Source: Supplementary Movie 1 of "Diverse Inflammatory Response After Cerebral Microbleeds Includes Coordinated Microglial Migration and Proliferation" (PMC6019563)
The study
The authors use a laser to injure single small arterioles in the cortex of living adult mice, viewed through a chronic glass cranial window, and follow how inflammatory cells respond, using 2-photon microscopy and fluorescent reporter mice.

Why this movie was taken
It shows the injury method used throughout. Short bursts of tightly focused femtosecond laser pulses are aimed at the edge of the lumen of a penetrating arteriole, a vessel that dives from the surface into the brain, to rupture it. Single view, about 1 frame per second (70 frames), played 5 times faster; field of view 260 µm. No clock or labels are printed. The movie legend does not give the colours or genotype. Magenta is probably blood plasma (injected Texas Red dextran, as in the related figure). Green is probably GFP in CX3CR1-expressing cells, mainly microglia, if this is a Cx3cr1-GFP/+ mouse. Yellow is not explained. The targeted vessel is not marked.

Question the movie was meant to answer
What happens to the targeted vessel, the blood plasma and the surrounding tissue during laser irradiation and just afterwards?

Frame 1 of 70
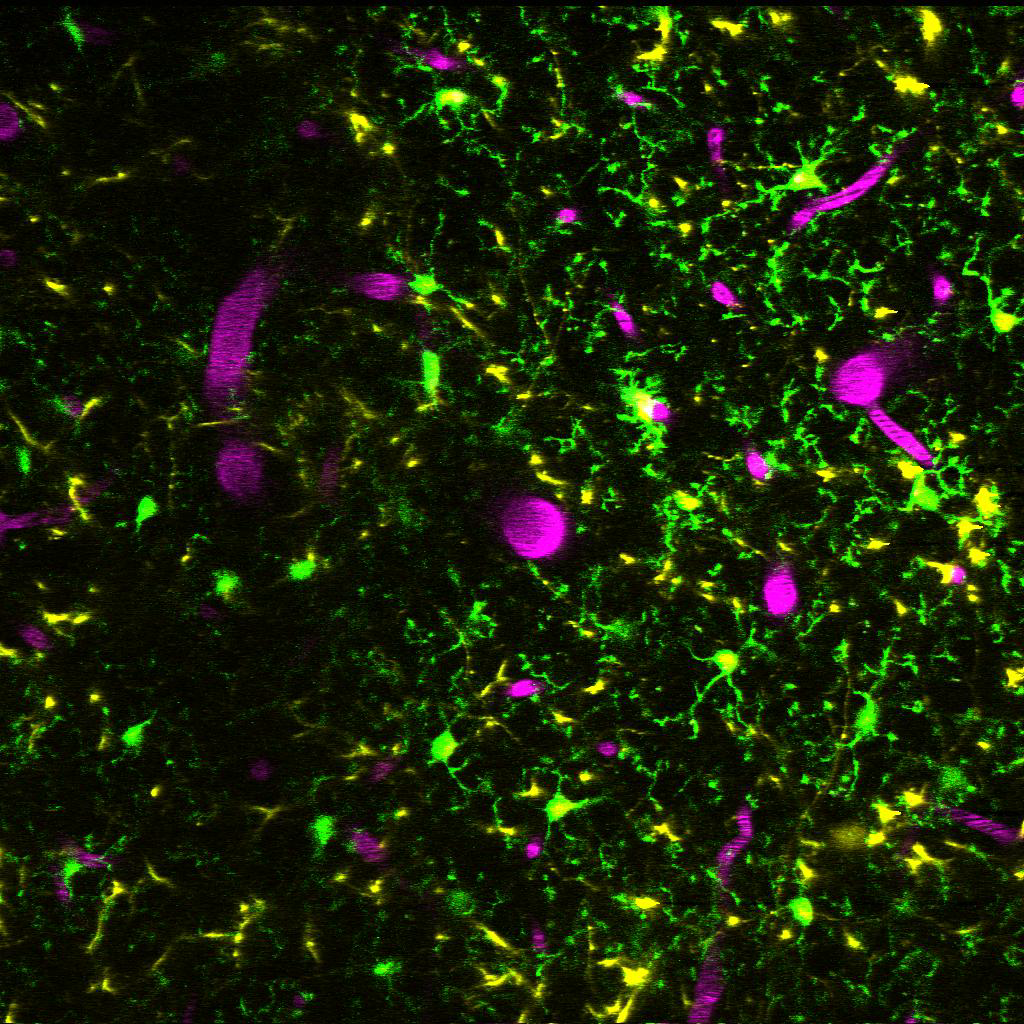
The cortex here is intact: blood stays inside its vessels and the resident immune cells sit at rest among them. The plasma label, probably Texas Red dextran, fills sharply bounded lumens with no haze in the tissue between them, so the endothelial barrier is holding. Fine dark streaks across several lumens are probably red cells, which exclude the dye, passing as the laser scans, so blood is flowing. Small profiles a few micrometres wide are capillaries. The larger round ones, including one about 16 µm across near the centre, are vessels cut across as they run through the imaging plane. Penetrating arterioles look like this, feeding the capillary bed beneath the surface, but ascending venules do too, and one frame cannot separate them.

The GFP-positive cells, probably microglia, have small somata and fine branched processes, the surveying form known from healthy brain; one soma abuts a capillary. They look sparser on one side of the field, where the dimmer plasma suggests light lost to overlying tissue or vessels. The third, unexplained signal marks short processes and patches whose identity I can't assign.

The laser will test how the wall of one arteriole fails: whether plasma escapes, how far it spreads, and whether bleeding stops. No injury is visible yet.

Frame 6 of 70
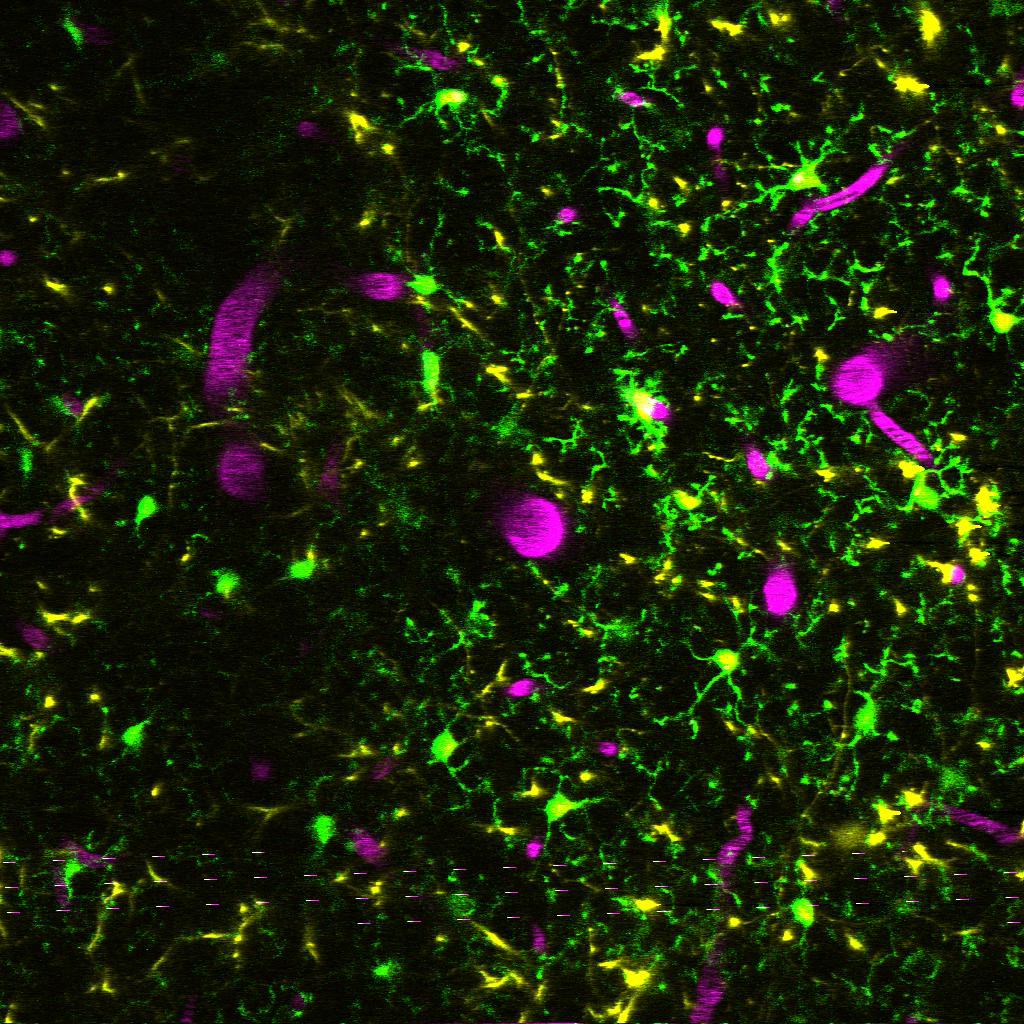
Blood keeps flowing through intact vessels up to the moment the laser probably first fires. The dark streaks in the larger capillaries shift from frame to frame, and one small capillary profile loses most of its plasma signal for a single frame and then refills. This supports the earlier reading of dye-excluding blood cells passing through. Vessel calibres hold steady, the tissue between vessels stays free of plasma haze, and the microglia keep the same somata and branches, as expected over about five seconds.

In the latest frame, regularly spaced dashes cross a narrow band of scan lines late in the image. They are not a tissue structure. They are probably light or electrical pickup from the pulse train, lasting roughly 70 ms, so they mark when the laser fired, not where. If the scan runs downward, the central and upper vessels were imaged before the burst, and their intact walls do not yet show whether it did any damage.

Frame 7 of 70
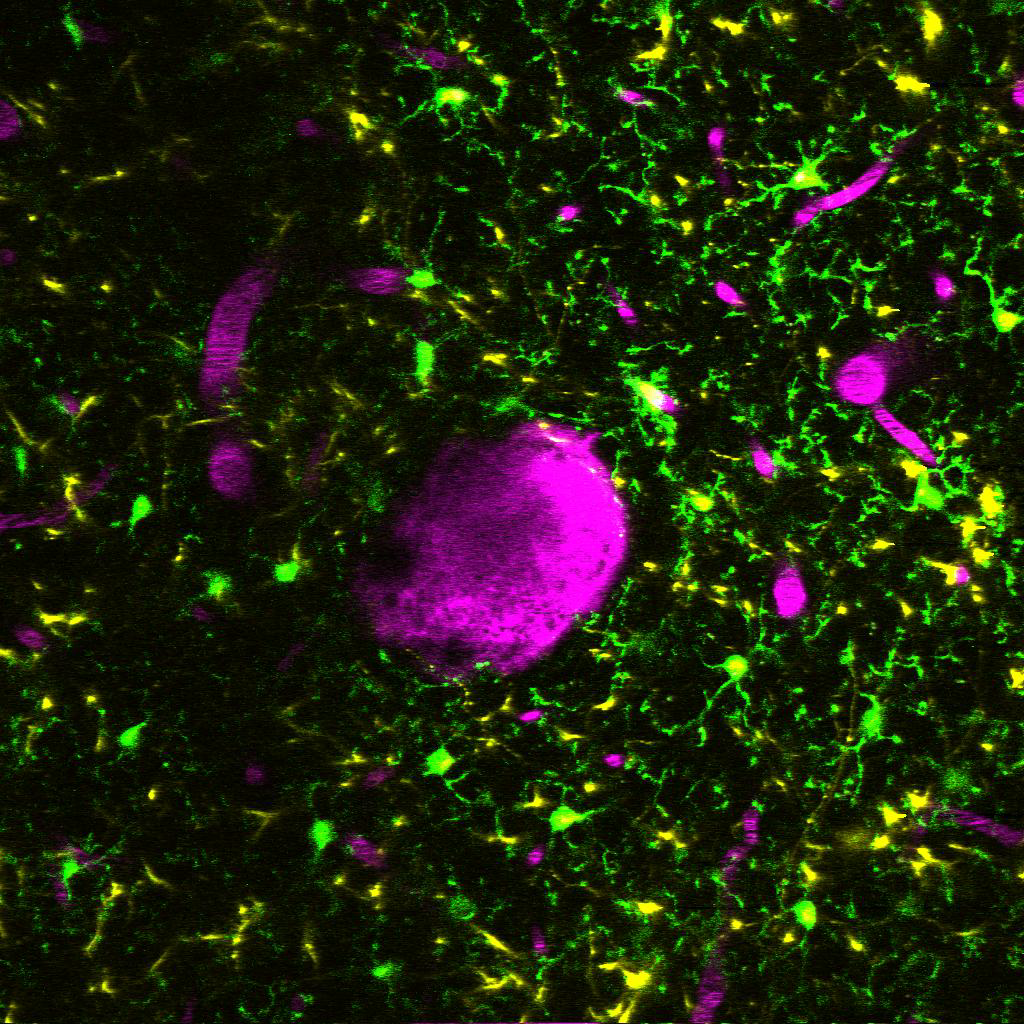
The central vessel, about 16 µm wide, has ruptured, so it was the laser's target, and the dashes in the previous frame did mark the firing. Within about a second, plasma has filled a pool roughly 70 µm across, and the original lumen can no longer be told apart inside it. Diffusion could not spread dextran that far so fast, so blood is being driven out by pressure, which fits an arteriole but does not prove it is one.

The blood pushes tissue aside more than it soaks in. The pool has a sharp edge on one side, and neighbouring microglia and capillaries have shifted outward, most strongly close by: a capillary just beyond the pool moved about 7 µm and looks flattened. A cavitation bubble from the laser may have helped open the space. Dark spots within the pool are probably red cells or displaced tissue, both of which exclude dye.

More distant vessels still carry streaked plasma, so the leak is local. The microglial movement is passive displacement; no directed response is visible yet.

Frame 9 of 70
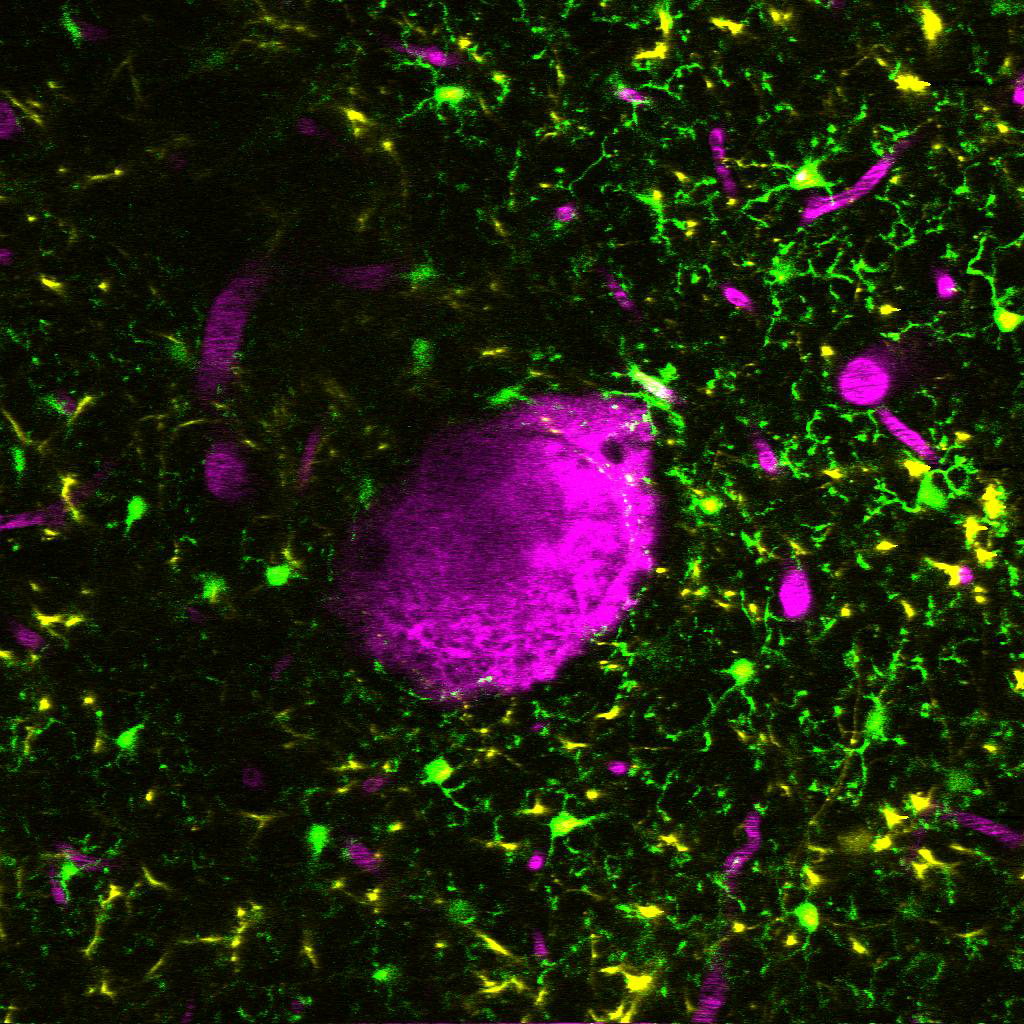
Blood is still being driven into the tissue, but much more slowly: the pool grows from about 70 to 80 µm across in two seconds, having covered most of that distance in its first second. Rising tissue back-pressure or a weaker leak could explain this; the frames cannot say which.

The earlier picture of pushing more than soaking in now needs adjusting. On the sharp side, plasma has crossed the speckled line that marked the edge and flowed around a dark body about 6 µm wide, probably a cell that excludes dye. Plasma is probably entering spaces between cells there, and the netlike lower part may be the same.

Pushing continues too. The flattened capillary below the pool narrows and nearly loses its plasma signal, so it is being squeezed shut or moved out of focus. Above the pool, microglia and a capillary dim together, suggesting vertical displacement or shading by blood. Vessels farther away still carry streaked plasma.

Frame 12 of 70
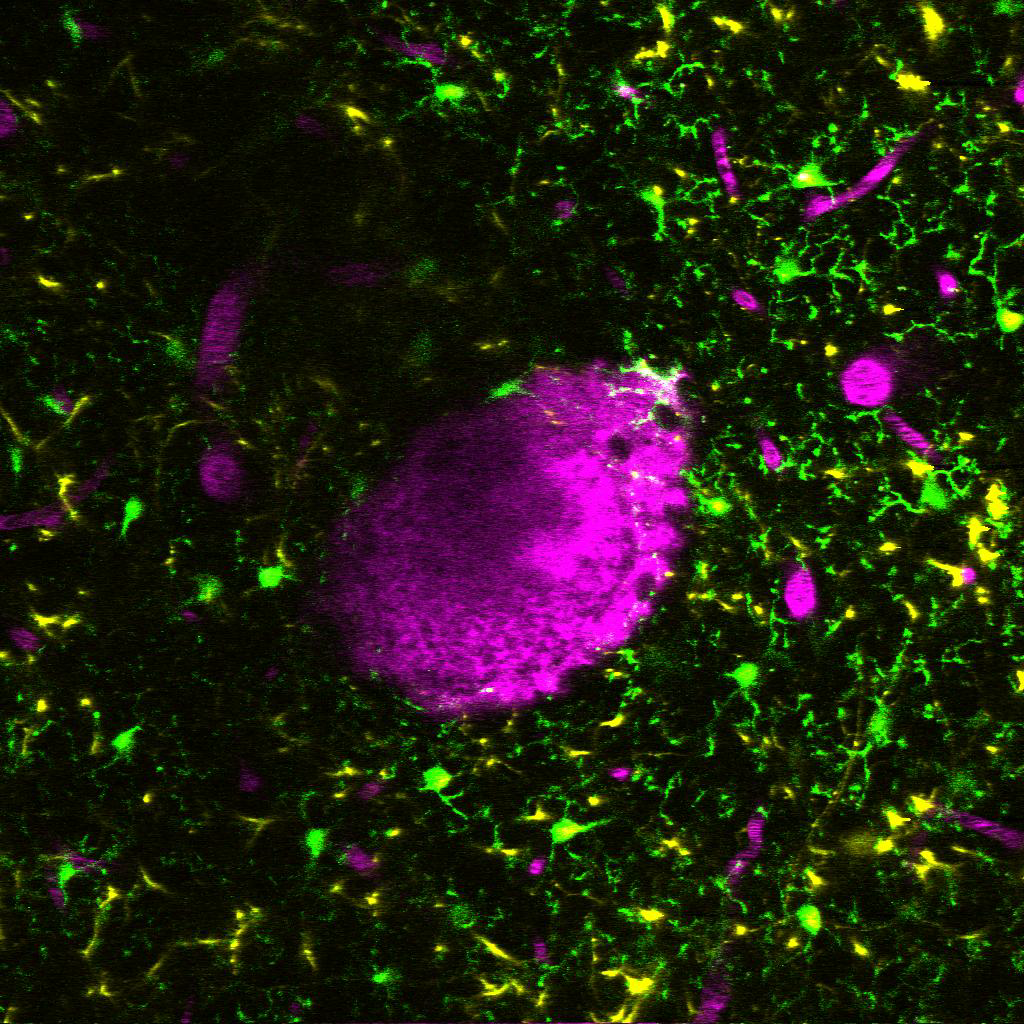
Plasma is now soaking into the parenchyma faster than the parenchyma is being pushed away. On the sharp-edged side the front advances about 6–9 µm in three seconds, while the speckled line and the first dye-excluding body stay nearly in place and the tissue just outside moves only about 2 µm. Plasma has surrounded a second dark body about 7 µm wide, probably another cell soma, and the processes of a microglial cell that lay at the border. The front has become scalloped, which fits fluid threading between cells along paths of least resistance.

Below the pool the tissue is pushed outward by the same 2 µm, but plasma outruns it there too, advancing about 4–6 µm. Displacement is therefore roughly even around these borders, and what differs is how easily plasma penetrates. The pool now averages about 90 µm across and is longer than wide, so the leak has not sealed.

Microglia and capillaries above the pool fade further, from shading by blood or vertical displacement. Distant vessels still carry streaked plasma, and no microglial process is visibly extending toward the injury.

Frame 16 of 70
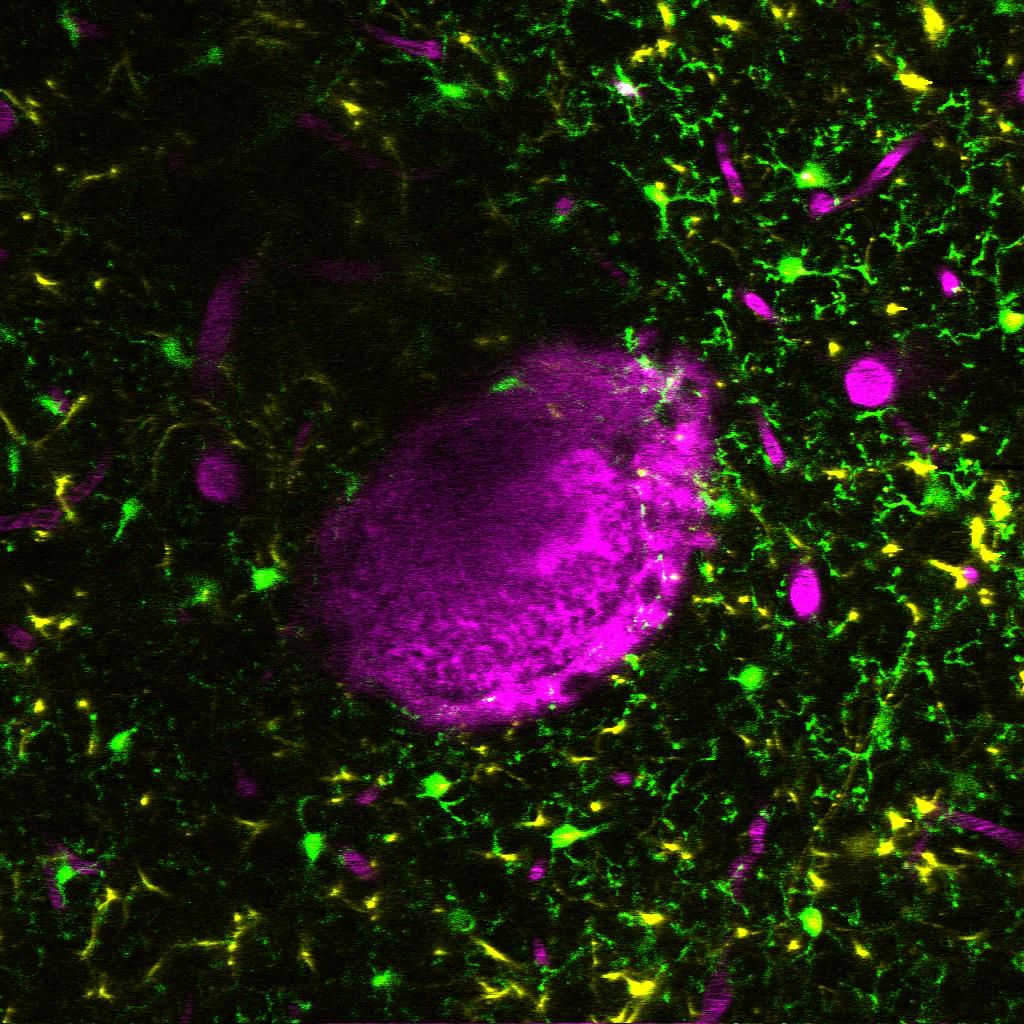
Plasma is still leaking into the parenchyma, but its front is slowing. On the sharp-edged side it advances about 4–7 µm in four seconds, having covered 6–9 µm in the previous three, and below the pool about 4 µm. The tissue just outside moves 1–2 µm on both sides, so plasma is threading between cells all round, most freely on the sharp-edged side. There it now reaches the soma of a microglial cell that lay just outside.

The pool measures roughly 120 by 80 µm and is still growing, so bleeding has not stopped. The slowing fits rising tissue pressure or a weakening leak; early clotting is possible but not shown. Dark speckling extends into the previously bright interior, probably because more red cells fill this plane, although blood above it may also be absorbing light. The result resembles the red-cell-rich core with a plasma-filled rim described after the same kind of injury (PMC3197572).

A vessel beyond the pool's dim side also fades, from shading, a shift out of focus or lost plasma. Vessels on the far side remain filled, and no microglial process is visibly extending toward the blood.

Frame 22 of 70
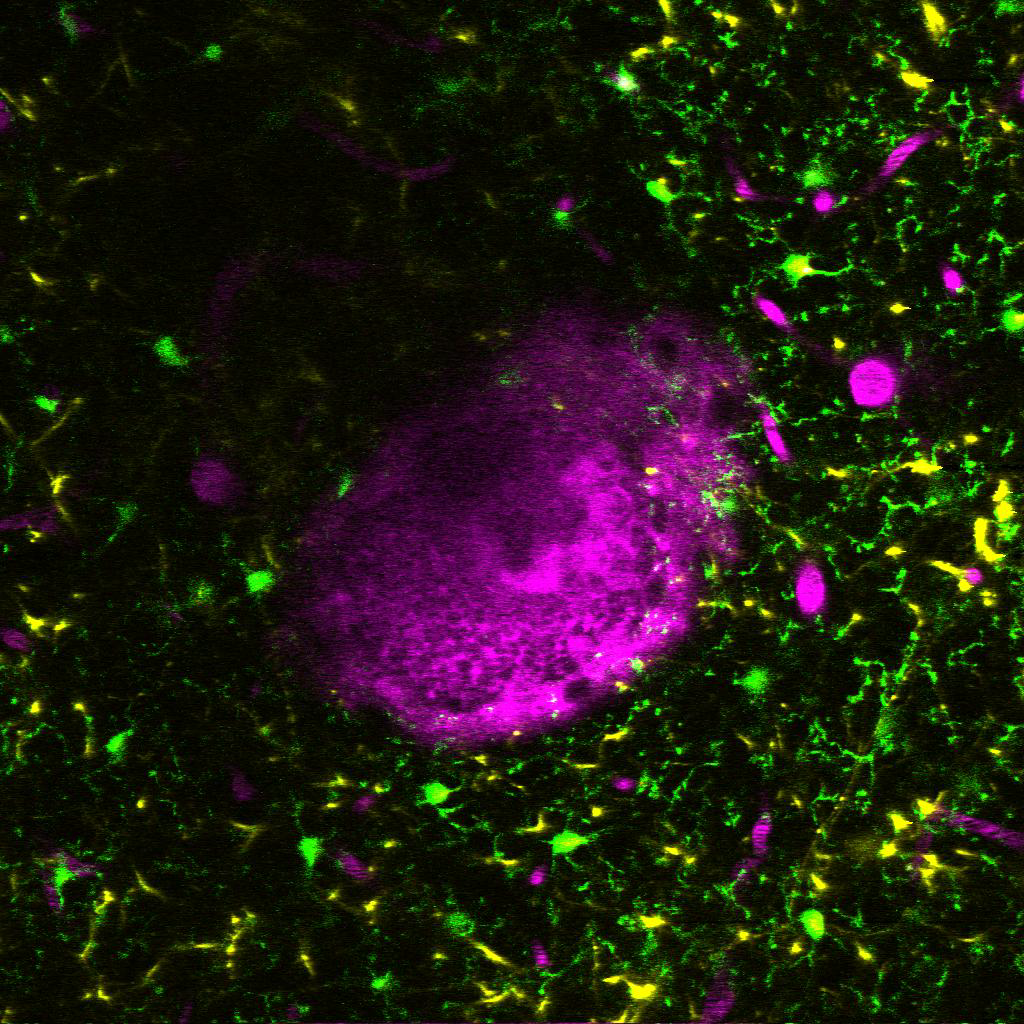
Plasma is still being driven into the parenchyma, and the slowing seen earlier continues over the pool as a whole. Its cross-section grows by roughly 230–280 µm² per second, against 310–330 before, and it now measures about 135 by 90 µm. Only one sector of the sharp-edged side nearly holds its pace, advancing about 9 µm in six seconds; other borders gain 4–6 µm while the tissue outside moves 1–2 µm. The microglial soma the front had just reached is now enveloped, as are more dark, cell-sized bodies about 8 µm wide. The front has nearly reached a capillary that looks narrower, perhaps compressed or tilted.

Inside the pool, the bright plasma patch changes shape every second, so its contents are probably still flowing rather than clotted, with fresh plasma mixing among red cells.

Above the pool, some somata and vessel segments vanish while a different soma and a curved capillary appear. Shading alone cannot do this, so tissue is also moving vertically through the imaging plane; shading may add to the dimming. Microglia show no clear process extension toward the blood.

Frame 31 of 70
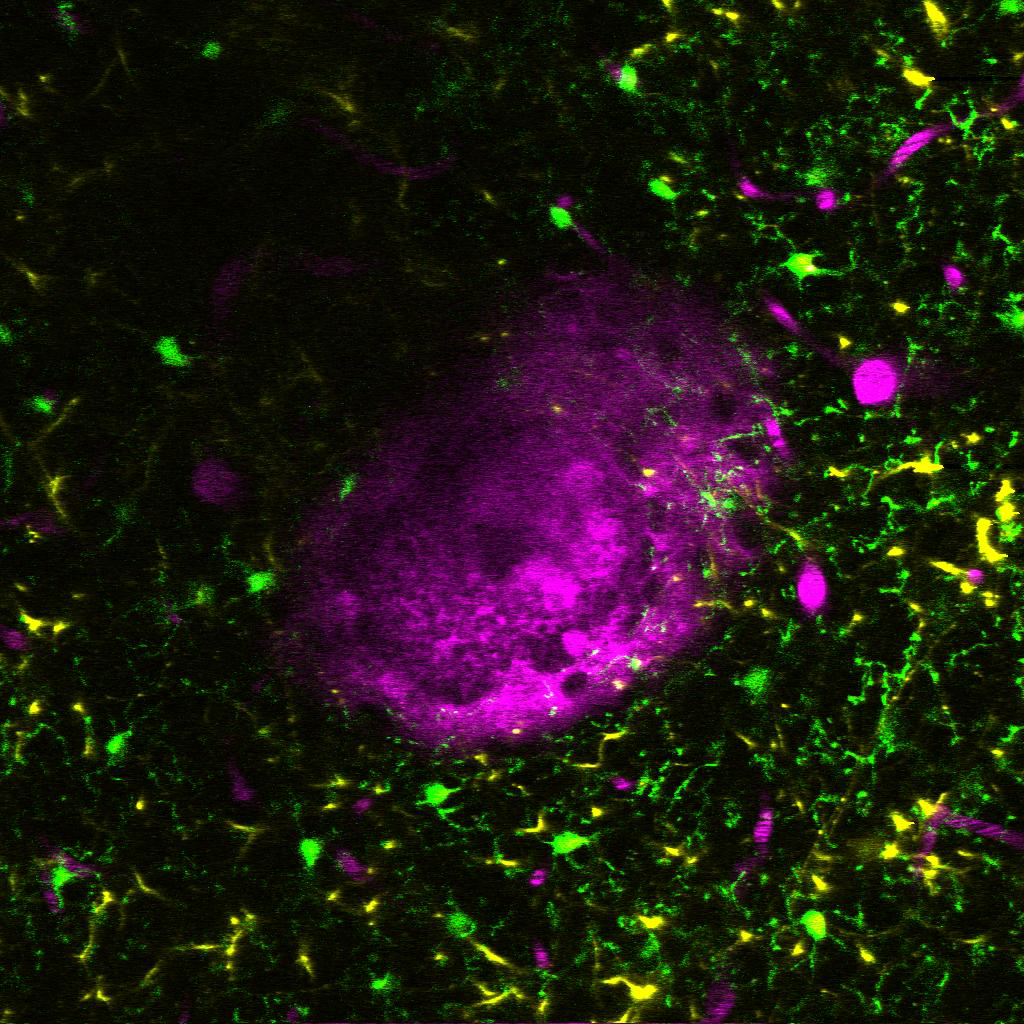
The hemorrhage has stopped pushing tissue outward, and the blood-filled cavity has begun to close in. Over the first few seconds the surrounding tissue slows to a halt. From about 25 s the inner rim of the cavity reverses: speckled tissue and a dark, cell-sized body at the lower rim move about 1–3 µm back toward the centre, while tissue farther out hardly moves. The pressure inside has probably fallen below the recoil of the stretched tissue, because the leak is weaker or because plasma is draining outward. A drift of the imaging plane along a tapering cavity could add to this.

Plasma itself keeps seeping outward past the turning rim, about 4–10 µm above the pool and less evenly on the sharp-edged side, where it reaches the nearby capillary. The lower front stays put.

The central plasma patch still changes every second, so blood there probably flows. Beside it a rounded dye-poor spot emerges as its plasma signal falls by nearly half. Dark clumps about 10 µm wide near the lower rim persist; they may be packed red cells or early clot. Enveloped microglia keep their GFP and branches.

